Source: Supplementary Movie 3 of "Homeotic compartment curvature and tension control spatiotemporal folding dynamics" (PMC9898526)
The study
The authors film living Drosophila pupae while a fold forms between the future head and thorax, where the adult neck will lie. They ask which forces and tissue shapes shape this folding, using live imaging, genetics and laser cutting.

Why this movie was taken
It is an example of the laser ablations used to probe tension in the neck epithelium. Top panel: ablation at the apical (outer) side of the cells; bottom panel: ablation at the basal (inner) side. The methods say a multi-photon laser cut a 34.5 × 17.25 µm rectangle, long side along the head-to-tail axis, in pupae 14–24 h after pupa formation mounted under a coverslip; the red dashed boxes appear to mark it. The horizontal direction is then the medial-lateral axis. The grey signal is probably the F-actin marker utrABD::GFP, but the methods also list Ecad::3xGFP (cell junctions). Genotype and exact age are not stated for this movie. One image per second; clock in seconds. The scale bar length is not given.

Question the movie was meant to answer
Is the tissue under tension along the medial-lateral axis at its apical and basal sides, judged by how it moves after each cut?

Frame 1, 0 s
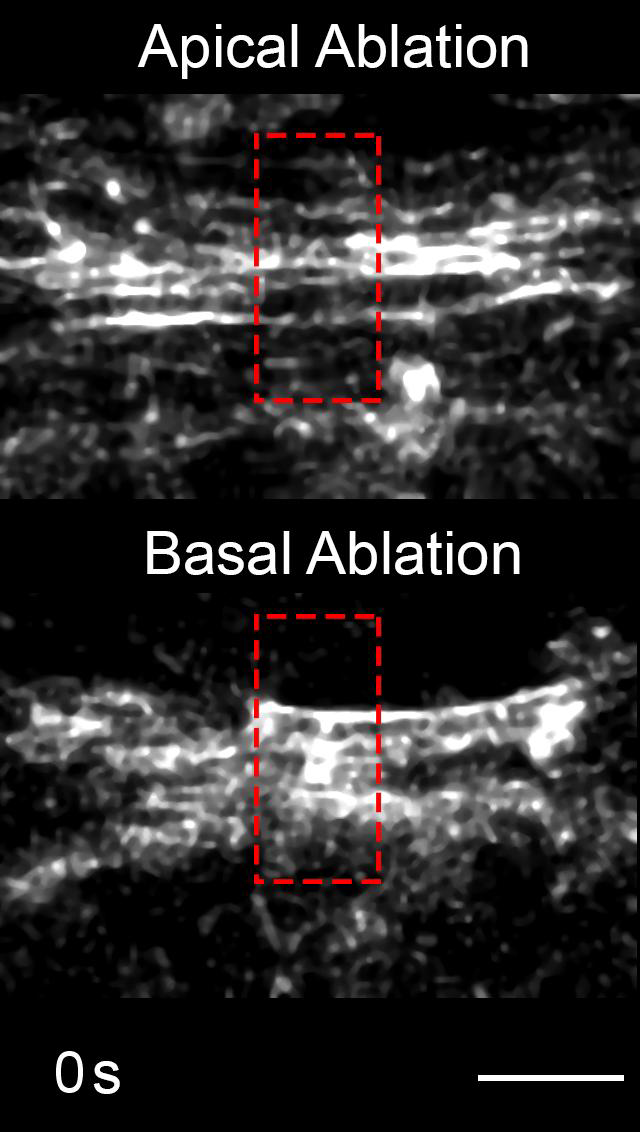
The neck epithelium is a single cell layer lying between the future head and thorax. At its apical side, cells are joined by adherens junctions lined with actin and myosin, while at the basal side cortical actin faces the basement membrane. In other epithelia, myosin pulling on actin linked from cell to cell through junctions can make a row of cells act as one contractile cable. On a curved body surface, a cable under tension also pushes inward, so a medial-lateral cable here could help drive the fold.

The cut tests this: severing a stretched structure lets its ends spring apart within seconds, at a speed set by tension relative to drag, whereas a slack one hardly moves.

The tissue still looks uncut, with signal running through both boxes. Apically, the marker, probably F-actin, is concentrated in several nearly parallel medial-lateral strands spanning many cells, as expected of a supracellular array, although elongated cell borders could look similar. Basally, the cells show a coarser, patchier mesh with some medial-lateral alignment and one smooth, gently bowed edge. That edge could be a taut bundle or just where the curved tissue leaves the focal plane. Alignment alone does not prove tension; the recoil must show it.

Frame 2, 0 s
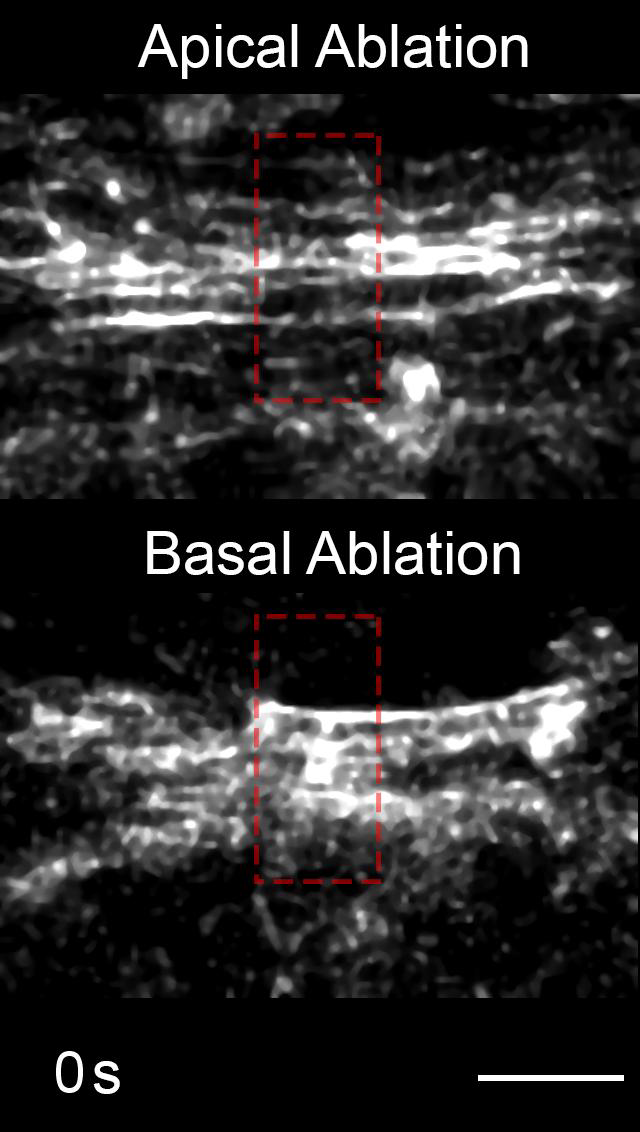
The neck epithelium has not visibly changed at either level: the apical strands and the basal mesh, including its smooth bowed edge, keep the same shape and still run unbroken through the marked regions. Only the overlay outlining the planned cut is fading. Because the clock is still at 0 s and the pattern matches in detail, this is probably one held image, so the stillness does not show that the tissue is slack or that its forces are balanced. It simply remains the uncut reference against which any recoil, apical or basal, must be judged.

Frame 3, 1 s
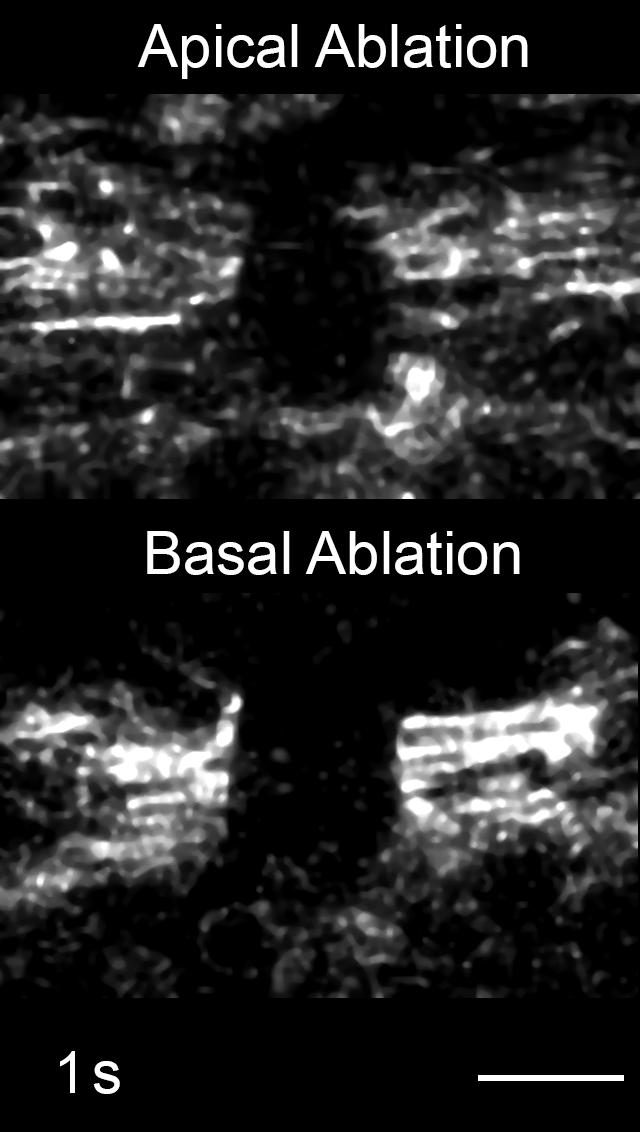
The neck epithelium springs apart along the medial-lateral axis at both levels, so both sides were under tension. The empty box alone proves little, since the laser destroys or bleaches the marker inside it; the informative sign is movement of tissue outside it.

Apically, cell borders and strands level with the middle of the cut have shifted outward by about 2-4 µm on each side, while a bright round body beside one end of the wound has not moved, so this is not whole-field drift. The bright part of one prominent strand now stops several micrometres short of the cut margin and a dimmer, bent tail continues toward it, as expected of a severed strand that has lost its pull, though a focus shift could also dim its end.

Basally, the gap is about a quarter wider than the box. Features near the cut faces have retracted by about 4 µm and those farther back by about 2.5 µm, so each stump has shortened along the axis of the pull. The bowed edge is severed and its remnant pulled back with the neighbouring mesh, now brighter, probably because actin-rich material is compacting.

Movement within a second fits release of stored tension rather than cell migration or wound repair. One gap per level cannot rank the tensions, because drag may differ.

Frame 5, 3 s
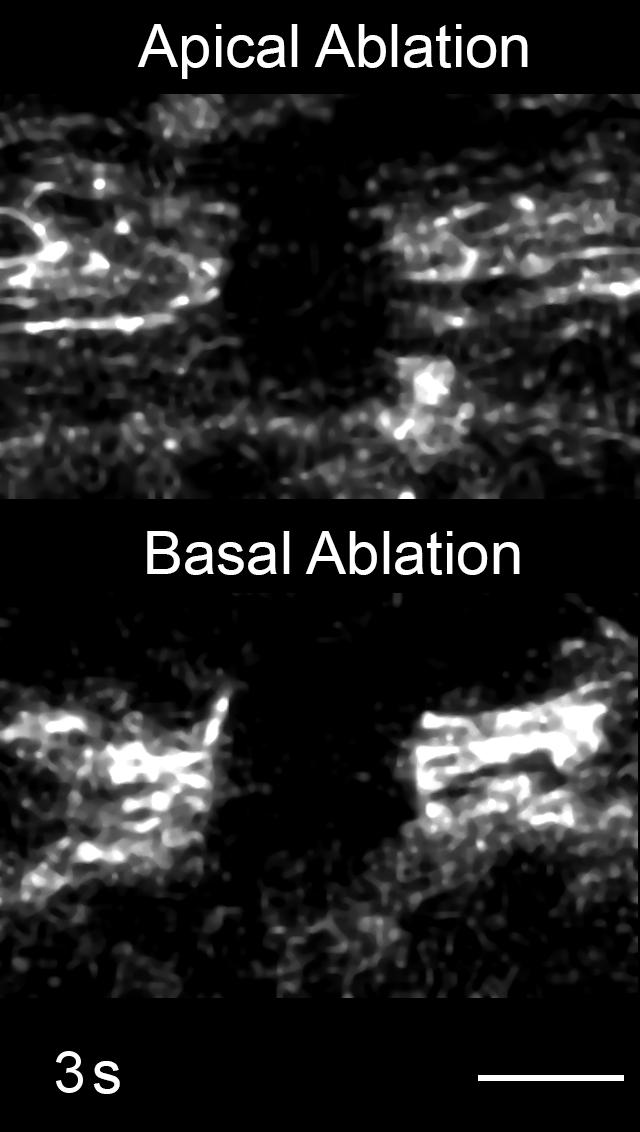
The neck epithelium is still relaxing along the medial-lateral axis at both levels, but much more slowly than in the first second, as expected when released tension is resisted by viscous drag and by the remaining attachments.

Basally, both stumps keep retreating roughly symmetrically, widening the gap by about 4 µm over these two seconds. Features near the cut faces move only about 1 µm per side, against about 4 µm in the first second. A fast jump followed by slower relaxation is also seen in cut fly pupal wing epithelium (PMC10843330). The transverse faces stay compact and the bundles within them aligned, so the basal layer recoils as a coherent sheet.

Apically, cell borders and strands on both sides shift outward by about 1-1.5 µm. The bright segment of the prominent strand moves with them at its outer end, while its inner end pulls back by about 5 µm, so the segment looks shorter. Its dimmer tail stays bent toward the cut edge, probably because it is slack but still tethered to neighbouring cells; dimming as it slackens or leaves focus could account for the shortening.

The bright body beside the wound also shifts outward by 1-2 µm, so it is not a fixed reference after the first second, but opposite movement of the two sides still rules out simple drift. Neither wound shows closure.

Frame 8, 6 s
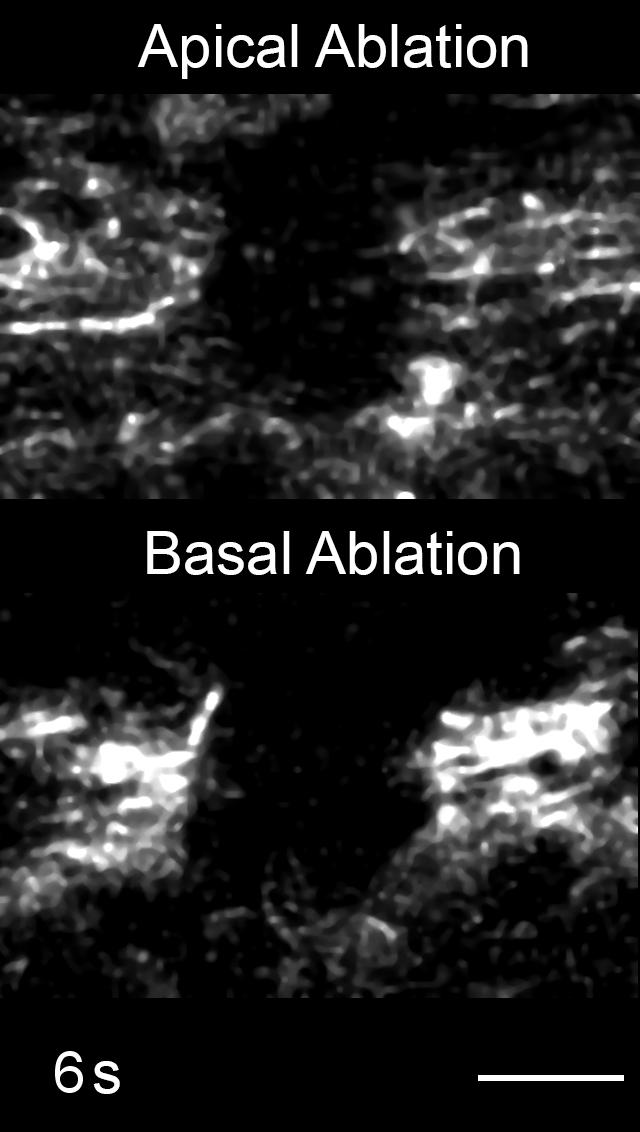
The neck epithelium keeps recoiling along the medial-lateral axis at both levels, but more slowly. Stored tension is probably running down against drag from neighbouring cells and surrounding material.

Basally, the gap widens by about another 4 µm in three seconds, when the previous 4 µm took only two. Both stumps keep their aligned bundles and still retreat as sheets. The bright spur at the corner of one stump stays attached and is carried along, so it is probably a slack remnant of the severed edge rather than a new protrusion.

Apically, the wound widens by roughly 4 µm, and strands and cell borders well away from it shift outward by 1-2 µm, so the release spreads through connected cells. The bent strand tail withdraws with its margin, supporting a persisting tether. The bright body barely moves.

Faint curved signal beside the basal gap changes from frame to frame, and no actin ring or inward movement indicates repair.

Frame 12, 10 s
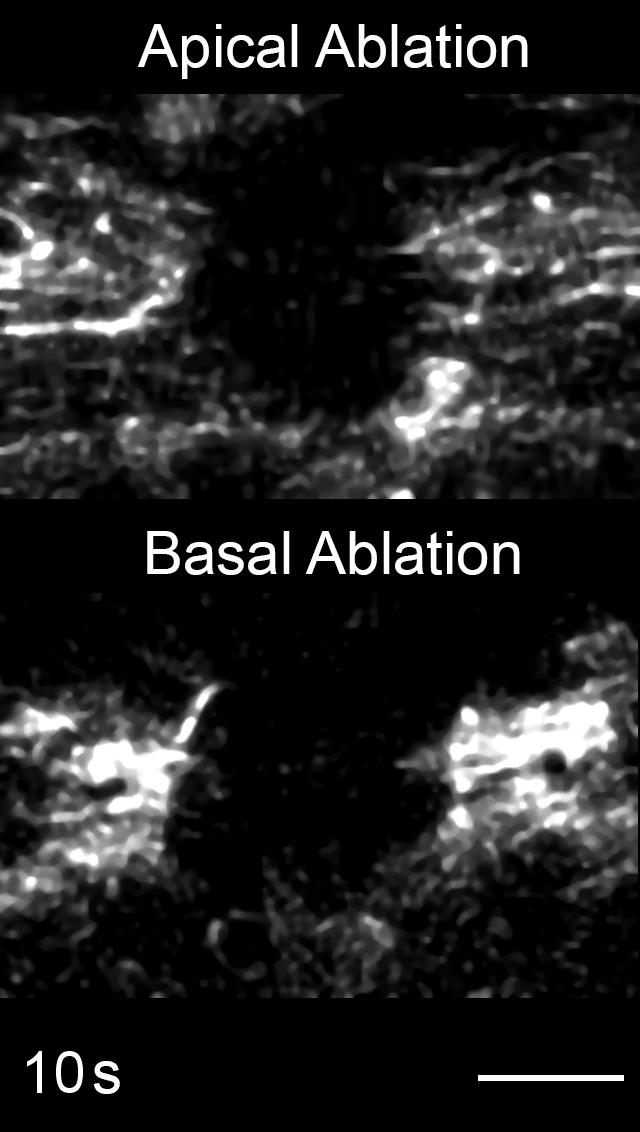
The neck epithelium is still releasing medial-lateral tension, but its recoil is slowing at both levels as the remaining pull is spent against drag and surviving attachments. The basal gap widens by about another 4 µm in four seconds, about 1 µm/s, compared with about 1.4 µm/s over the previous three. Both stumps contribute and keep their aligned bundles, so the severed layer still withdraws as a connected sheet.

One attachment now shows itself: the basal spur leans as its base retreats with the stump while its tip lags. I earlier called it a slack remnant carried along; its tip is more likely tethered to material outside the stump.

Apically, the wound widens at about the same rate, with landmarks on each side shifting outward by 1-2 µm, and the severed strand's tail now curves along the wound margin. Because this bend continues the old strand, it is probably its slack end rather than a new repair cable. The bright body's looped shape appears only in the last second, so a focus change could explain it. Neither wound is closing.

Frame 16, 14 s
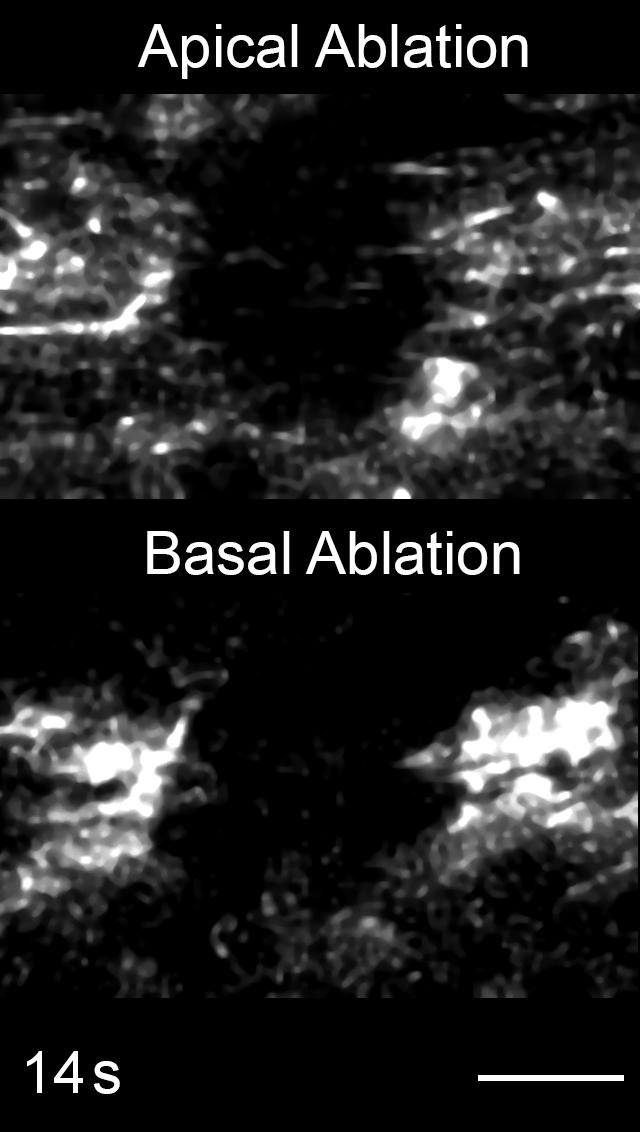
The neck epithelium continues its medial-lateral recoil, but the two levels now begin to differ: the basal side is running down faster than the apical side. Basally, the gap widens by about 2-3 µm in four seconds, compared with about 4 µm over the previous four, and both stumps still contribute similarly. Apically, the wound widens by about 3 µm, the severed strand's bend retreats by 1-2 µm, and landmarks on both sides still move outward by about 1 µm each, roughly twice as far as comparable basal features. The apical layer may be held back by more drag or may yield more slowly.

More basal attachments seem to be straining. The spur's bright part retreats with its stump, while its outer end dims and breaks into faint pieces. This fits a tether thinning or beginning to give way, though it could also be leaving focus. On the opposite stump, a faint point already present at 10 s barely moves at its tip while the face behind it withdraws. It is thus probably a trailing strand rather than a new protrusion.

The bright apical body has lost its loop, which supports a focus change. Faint streaks inside the apical wound are too brief to count as repair, and neither wound closes.

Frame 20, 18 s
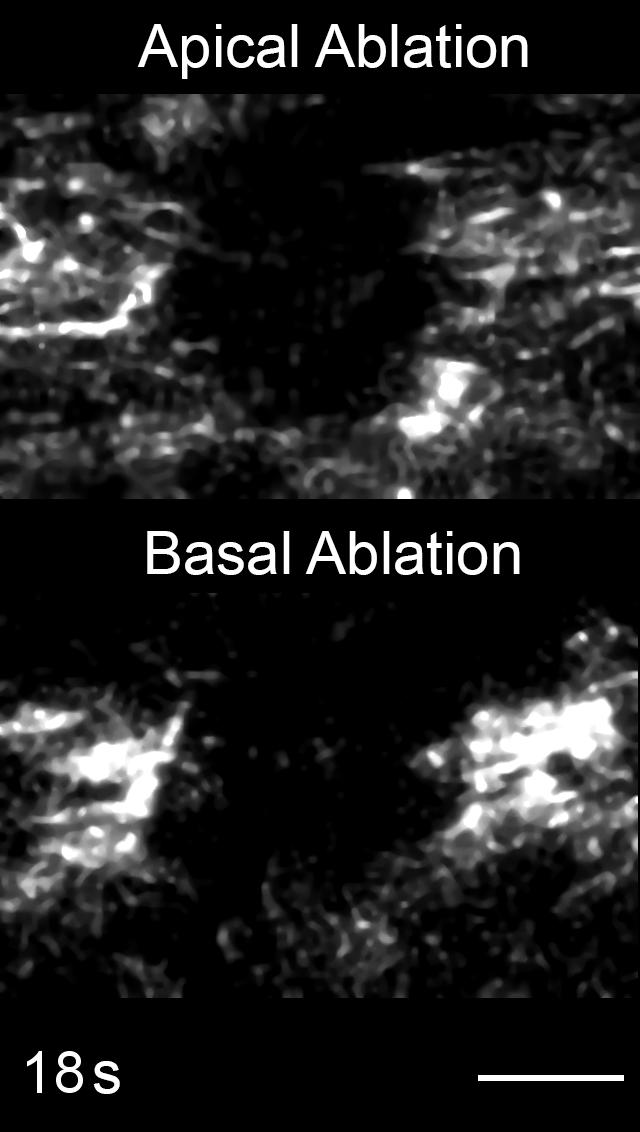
The neck epithelium has spent most of the basal tension released by the cut, while its apical side is still creeping apart. The basal gap widens by only about 1-1.5 µm in four seconds, down from 2-3 µm over the previous four. Apically, landmarks on each side, including the severed strand's bend, still move outward by about 1 µm, together about twice as far as comparable basal features. The movement stays opposite on the two sides, so it is recoil and not drift. This late creep probably reflects slow yielding of cells and their attachments, and says less about the original tension than the first seconds did.

The basal tethers seem to hold less. The spur's tip now retreats with its base and has no clear link to the faint pieces beyond it. The opposite trailing strand has lost its sharp point and withdrawn by about 2 µm, faster than the stump behind it. Both fit release or failure of tethers, though loss of focus remains possible. Apical strands near the margin flicker without clearly advancing, and no repair ring forms.

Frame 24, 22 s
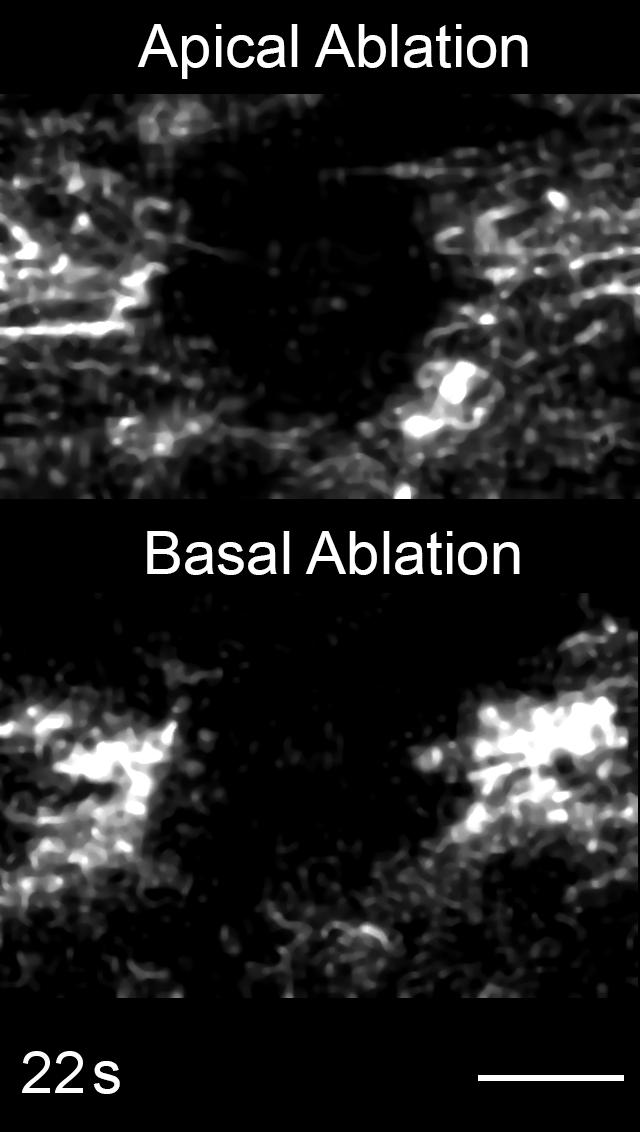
The neck epithelium is close to mechanical rest at its basal side, but its apical side still releases medial-lateral tension slowly. Basally, the gap widens by about 1 µm in four seconds. Apically, it widens by about 2 µm, with the severed strand's bend and the opposite landmarks each shifting outward by about 0.5-0.7 µm.

The basal attachments still behave unequally. The spur shortens onto its stump, fitting release of its tip or loss of focus. The opposite trailing strand's knob now lags while its stump retreats, and the link between them dims, so my earlier idea that it had been released looks premature.

Apically, a faint thread lengthens by roughly 6 µm into the wound's edge within about three seconds, and a fine filament appears from the opposite margin at 21 s and is already shorter at 22 s. Both are probably too fast for cell protrusions; surviving or severed strands coming into focus are likelier. Strand ends at the thread's margin look hooked, perhaps slack, but only in the last second. Neither wound is closing.

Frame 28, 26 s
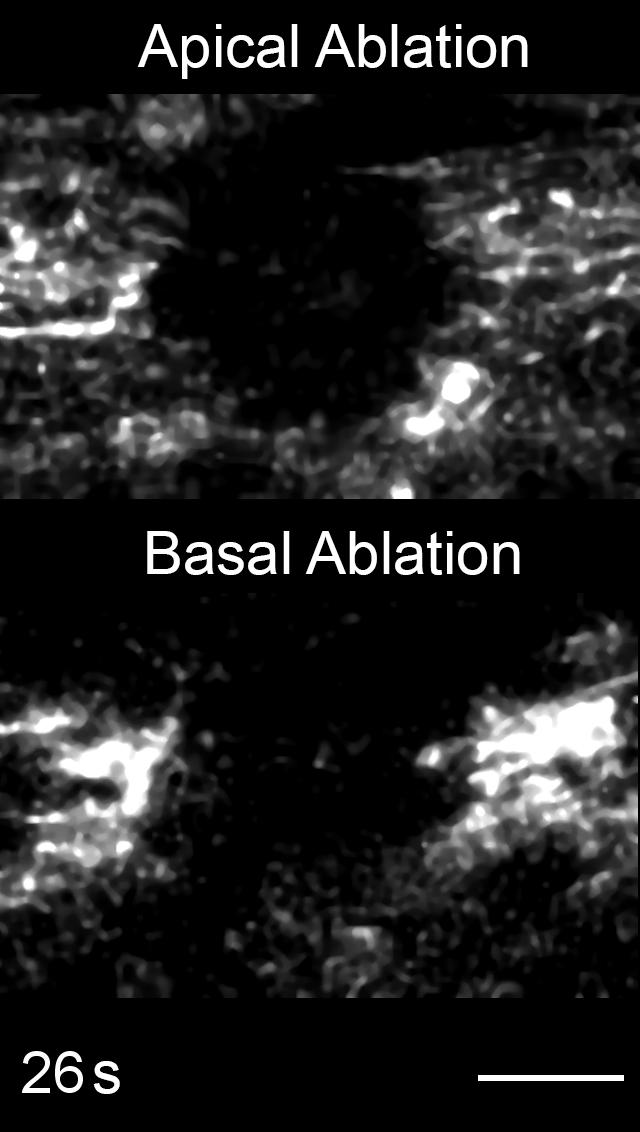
The neck epithelium has nearly stopped moving at its basal side, while its apical side keeps relaxing slowly along the medial-lateral axis. Basally, both stump faces and the spur hold position over these four seconds to within about half a micrometre, so the earlier creep has almost ended. Apically, landmarks on the two sides still separate by about 1.3 µm in total, and the wound widens by about 1-2 µm. The severed strand's corner shares in this outward movement, so the recoil is still tissue-wide and the strand is not merely settling on its own. Slower yielding or greater drag at the apical side could explain the longer tail.

The opposite basal knob stays put, now with faint signal toward its stump, so its link probably survives.

The apical thread's visible length rises and falls from second to second, supporting focus changes over growth. The hooked ends do not hold their shape, weakening my suggestion that they were slack. Both wounds remain open, without a repair ring or inward advance.

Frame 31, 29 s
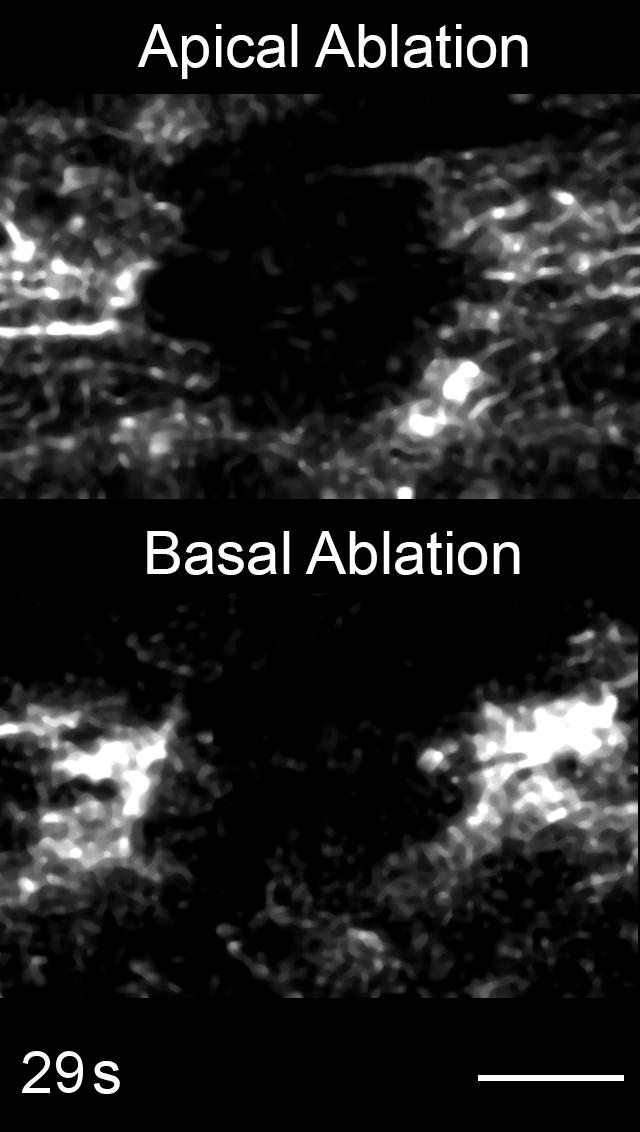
The neck epithelium has come to rest at its basal side but is still creeping apart at its apical side. Basally, both stump faces, the spur and the opposite knob hold position within the second-to-second flicker over these three seconds. The basal gap remains more than twice the width of the cut, so the severed layer has relaxed to a shorter state rather than being pulled back by surviving attachments.

Apically, landmarks on opposite sides still move apart by about 1 µm in total, near 0.3 µm/s, with no further clear slowing since 22 s. The severed strand moves with its neighbours, so this is connected tissue still relaxing. The apical layer therefore has not reached equilibrium when the movie ends.

The wound-edge thread first fades at its tip, then reappears a few micrometres farther into the gap. Finer strands sharpen nearby without the tissue advancing, so changing focus still explains this better than growth.

Neither wound shows a repair ring or inward advance. In fly embryos, an actin cable takes about 90 minutes to draw a wound of some 30 µm almost closed (PMC3994776), so this movie mainly captures passive release of tension that was present at both sides.

